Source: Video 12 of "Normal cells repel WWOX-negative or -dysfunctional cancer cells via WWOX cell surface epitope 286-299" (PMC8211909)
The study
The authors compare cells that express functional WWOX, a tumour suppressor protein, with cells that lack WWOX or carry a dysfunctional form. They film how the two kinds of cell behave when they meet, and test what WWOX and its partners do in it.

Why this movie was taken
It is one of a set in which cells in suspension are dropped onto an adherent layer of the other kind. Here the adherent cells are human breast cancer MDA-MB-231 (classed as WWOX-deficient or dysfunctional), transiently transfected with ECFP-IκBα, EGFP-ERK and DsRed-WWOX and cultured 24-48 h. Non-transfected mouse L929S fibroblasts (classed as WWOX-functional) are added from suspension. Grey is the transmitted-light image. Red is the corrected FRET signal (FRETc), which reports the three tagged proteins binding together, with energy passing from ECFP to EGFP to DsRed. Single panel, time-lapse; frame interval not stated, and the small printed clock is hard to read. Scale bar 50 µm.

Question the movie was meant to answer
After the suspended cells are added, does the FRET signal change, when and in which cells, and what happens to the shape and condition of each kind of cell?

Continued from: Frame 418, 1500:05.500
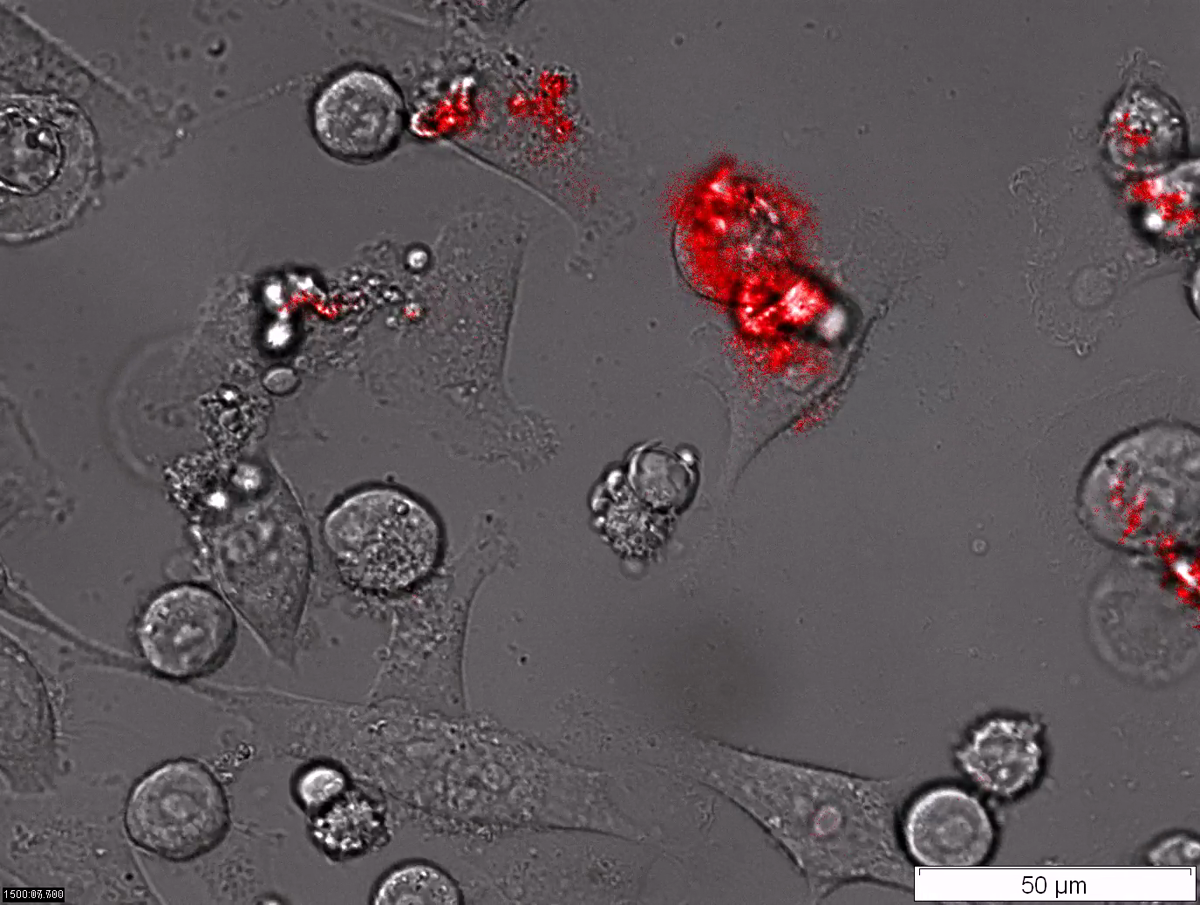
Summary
In transfected MDA-MB-231 cells, FRETc should rise when tagged WWOX, the NF-κB inhibitor IκBα and ERK assemble. The clock advances 15 units per picture, probably minutes, over 1500 (25 h). At the start the L929S cells, probably the refractile spheres, were newly settled on spread cancer cells. FRETc was nearly absent for three pictures, then appeared at 45 in the stellate, branched, spindle and right-edge cells at once. The overlay keeps a lasting shadow where the stellate cell and patches in the spindle and branched cells lay at 0–30. The display is therefore probably scaled to those pictures, and these cells probably held signal from the start. Afterwards the same few cells stayed positive; brief losses at 915, 1215 and 1365 reversed in the next picture and were probably detection or correction faults.

Cancer cells kept crawling by lamellipodial protrusion and tail retraction, while some died. The FRETc-negative oval cell rounded by 30, broke into blebs and beaded spikes by 225, and its remains inflated a thin sac by 825. Its vacuolated neighbour contracted and recovered before collapsing by 1110. A FRETc-bearing lamella beside the stellate mass collapsed into a blebbed body at 720. Some fibroblasts spread, many stayed round, and two probable fibroblasts underwent apoptosis-like breakdown at 1380 and 1440.

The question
The movie answers this partly. FRETc is seen from 45 onward in the stellate, branched and right-edge cells, but the timing of its onset cannot be read: it follows the display baseline, and a companion movie of the reverse arrangement also starts at its fourth picture. The best evidence for a real rise is the horizontal cell, which has no starting shadow, gains a patch from about 75, holds it to about 1110 and then weakens. The stellate area also enlarges late, from about 825. The spindle cell's smaller pool is nearly gone by 1500. Contact is not shown to cause any rise. FRETc does not predict fate: the horizontal cell stays spread, a positive body dies, and negative cells of both probable types die. Fibroblast deaths are late and few, and fit earlier reports that WWOX-deficient cells can kill WWOX-positive ones (PMC6529460). Signal on debris and untransfected cells limits specificity, and the movie has no culture of either cell alone.

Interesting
1. Bright cell remains are carried on flat, granular cells from about 1110 to 1500 and acquire sparse FRETc late. This could be clearance of dying cells, with labelled material passing between cells, or simple adhesion and autofluorescence. Confidence is low. A pH-sensitive label on dying cells, with confocal sections and an untransfected control, would test uptake.

2. The horizontal cell gains FRETc beside an intact-looking nucleus and holds it through much shape change. Complex could gather on perinuclear organelles, perhaps limiting IκBα or ERK signalling. Confidence is moderate for the location, low for complex identity. Golgi, endosome and lysosome markers, with acceptor photobleaching, interaction-dead WWOX and raw channels without baseline scaling, would test this.

3. The two fibroblasts that broke down late had never spread, while the neighbours that flattened early survived to the end. Poor adhesion could make fibroblasts vulnerable, or signals from cancer cells could kill them whatever their spreading; other round fibroblasts survived, so confidence is low. A caspase-3 reporter in fibroblasts plated with and without cancer cells, on weak and strong adhesive surfaces, would separate these.

